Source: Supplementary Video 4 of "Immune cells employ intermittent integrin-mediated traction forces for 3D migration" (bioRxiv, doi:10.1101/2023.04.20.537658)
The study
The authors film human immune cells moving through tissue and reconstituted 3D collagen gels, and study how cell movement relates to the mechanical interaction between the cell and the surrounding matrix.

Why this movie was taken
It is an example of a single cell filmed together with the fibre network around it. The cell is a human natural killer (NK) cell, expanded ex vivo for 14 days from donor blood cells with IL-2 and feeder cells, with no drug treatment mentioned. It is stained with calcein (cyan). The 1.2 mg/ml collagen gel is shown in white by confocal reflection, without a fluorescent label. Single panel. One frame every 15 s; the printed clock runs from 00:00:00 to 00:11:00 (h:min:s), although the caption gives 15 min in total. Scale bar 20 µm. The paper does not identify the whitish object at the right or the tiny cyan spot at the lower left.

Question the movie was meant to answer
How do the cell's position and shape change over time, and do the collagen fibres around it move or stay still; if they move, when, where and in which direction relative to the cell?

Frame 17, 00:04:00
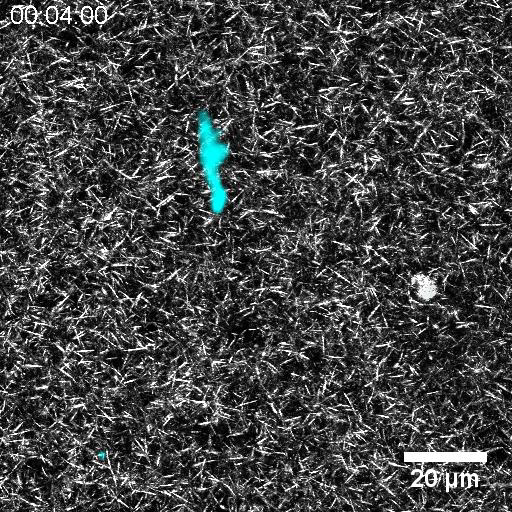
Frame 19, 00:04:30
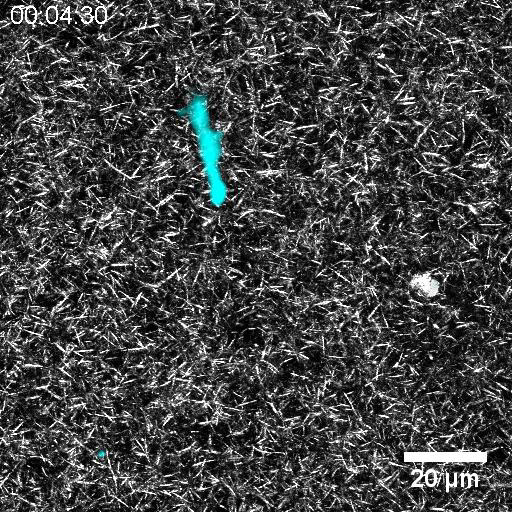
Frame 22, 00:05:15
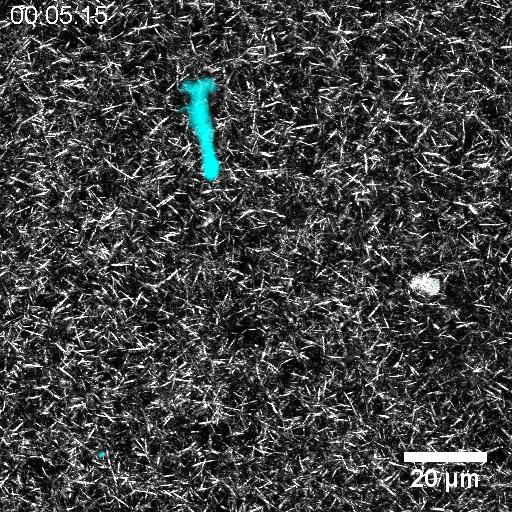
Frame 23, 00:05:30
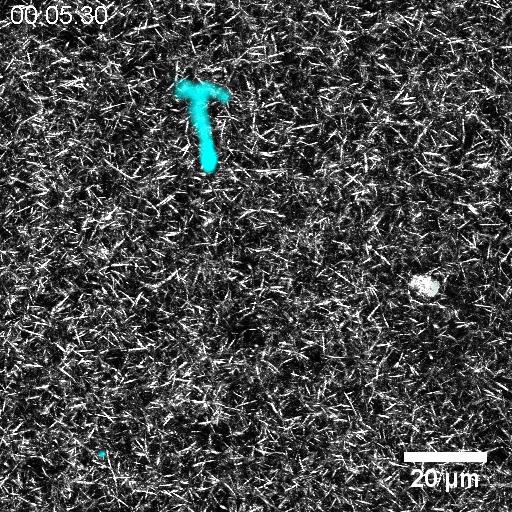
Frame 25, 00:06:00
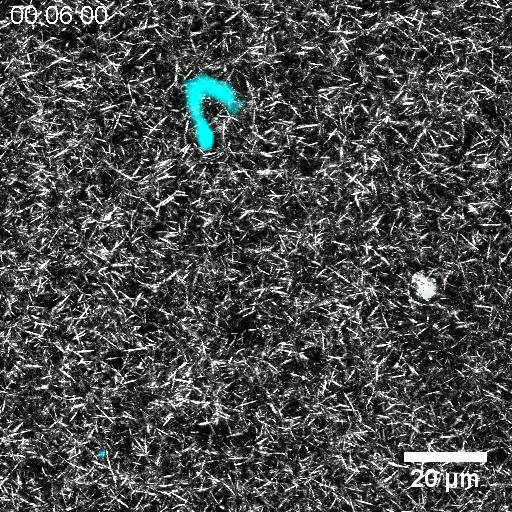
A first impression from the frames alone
The gel loads while the rear is held and recoils when the rear jumps, in three cycles. Seen/measured: at 4:00-4:45 the rear lags, the cell stretches from about 25 to 29-30 µm, and fibres at both ends converge on it (about 1.1 µm just beyond the tip, relative to the start). The fibres spring back in the same 15 s step in which the rear jumps over 3 µm (by 5:00). The pairing recurs at 5:45 (rear step about 3.4 µm) and 7:15 (about 2 µm, partial recoil). Convergence at both ends implies a contractile dipole under elastic tension. Inference: the cell grips fore and aft and contracts when its bulk or rear is caught, and the jump is the slip that unloads the gel. Against a strict rule, the 8:00-8:15 release comes with almost no rear movement, so the rear is not the only grip that can fail.

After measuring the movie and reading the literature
Killer cell's rear slips as stretched gel recoils
In one human natural killer cell crawling through collagen, the three largest spring-backs of the pulled fibres along its axis each fell in the same 15 seconds as a large forward step of its tail, but a second cell usually let the gel relax without its tail moving.

Limits first. This is one cell. The order of slip and relaxation cannot be resolved at 15 s, there is no adhesion or myosin label, and the pairing did not repeat as a cycle in either other movie measured.

The cell crawls for four minutes with little effect on the fibres, then begins to pull. I tracked cell and gel separately, hiding the cell and subtracting far-field drift. From 4:00 to 4:45 the rear slows to about 1 µm per step, the cell lengthens, and gel at both ends moves towards it, by almost 1 µm ahead and about 0.7 µm behind. In the next step the rear moves 3.4 µm and more than half of that displacement is lost. Smaller pairings follow at 5:45 and 7:15. All three axial releases above 0.2 µm come with a large rear step (3 of 3), at zero lag (r=-0.64; -0.54 without them). The converse fails: only 6 of 15 large rear steps unload the gel.

Some details change. The rear is slowed, not held. The first jump moves the whole cell without shortening it. The release at 8:00-8:15 is sideways: gel to the right and left had been drawn in and springs back as a side lobe disappears.

In Video 5 a tail anchored for minutes comes free with a strong recoil behind, followed mainly one frame later by recoil ahead, and the body does not leap. But 3 of that cell's 4 unloading episodes show no tail movement, so active relaxation is a serious rival. In Video 1 there is no relation. A nearly stationary cell sets the noise: events under 0.2 µm should not be read.

The best account of the three events is stick-slip traction: grip, contraction, elastic loading, slip. The two-ended loading and recoil are seen; adhesion, myosin and trigger are inferred. The recoil is too small to propel the cell alone.

The source paper already reports contractile bursts, their two-ended field, faster movement after relaxation and a uropod pulled free. Traction was sampled once a minute, and I found no statement of the 15 s pairing or the sideways release. Recoil on rear failure is known as slingshot migration in mesenchymal cells, and relaxation on detachment in fibroblasts. What is left is a modest case in one fast immune cell. Imaging at 1-2 s in many cells, with adhesion and myosin reporters, would settle the order.

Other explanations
1. Active relaxation first, with rear slip a consequence or coincidence (about 30%). For: 3 of 4 Video 5 unloading episodes, over up to three steps, without tail movement. Against: the 20->21 recoil is complete in one step and coincides with the largest rear step.
2. A bulge or nucleus caught in a pore loads the gel (about 20% as a contributor, overlapping). Against as sole cause: gel ahead moves back towards the cell. No nuclear label, so untested.
3. Focus shift, drift or out-of-plane motion (under 5%). Far-field correlation to frame 1 stays 0.88-0.96; sideways controls flat. Axial motion is not directly measured.
4. Missing frames (under 5%). Clock reads 04:45 then 05:00; periodic drift fits no better with a dropped frame at 20-21 (SSE 0.212 against 0.180; weak test, since a drop at some other early steps fits slightly better).
5. Patch bias from the moving cell (low): cell masked; fixed patches agree for the main events.

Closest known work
Nearest: PMC6414652 (opened by keyword), Wang 2019, 'slingshot migration': NIH3T3 and other mesenchymal cells stretch fibres, apparent trailing-edge adhesion failure, sudden recoil with cell translation. Same sequence. Left as new: a human NK cell, random collagen, three events within 2.5 min, small recoil, one sideways release.
PMC9395190 (opened by keyword), Godeau 2022: fibroblast force dipoles, extension read as elastic relaxation after local detachment; different cell and matrix, two dipoles beside the nucleus.
PMC9098560 (opened by keyword): bladder cancer cells in collagen, fibre relaxation after rear detachment, 10 min lag.
Source preprint (opened): bursts in NK cells at 1 min.
PMC6863396 (not opened; search listing only): rear retraction in 3D matrix.

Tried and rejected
Against the reading: no relation in Video 1 (r=0.08); Video 5 loses its correlation without the detachment (r=-0.24) and 3 of 4 of its unloading episodes lack tail movement; Video 4 shows none after frame 31 (r=-0.07); 9 of 15 rear steps of at least 1.9 µm do not unload; a nearly stationary cell gives up to -0.19 µm. Rejected: dropped frame (weak), drift or focus, rear as the only trigger, recoil as main propulsion. My earlier idea that jumps before 4:00 are load-free is weakened: one of three (step 14) unloads 0.18 µm, near the noise limit. The first registration failed on a library argument; the first Video 5 tail tracking was unstable and was redone.

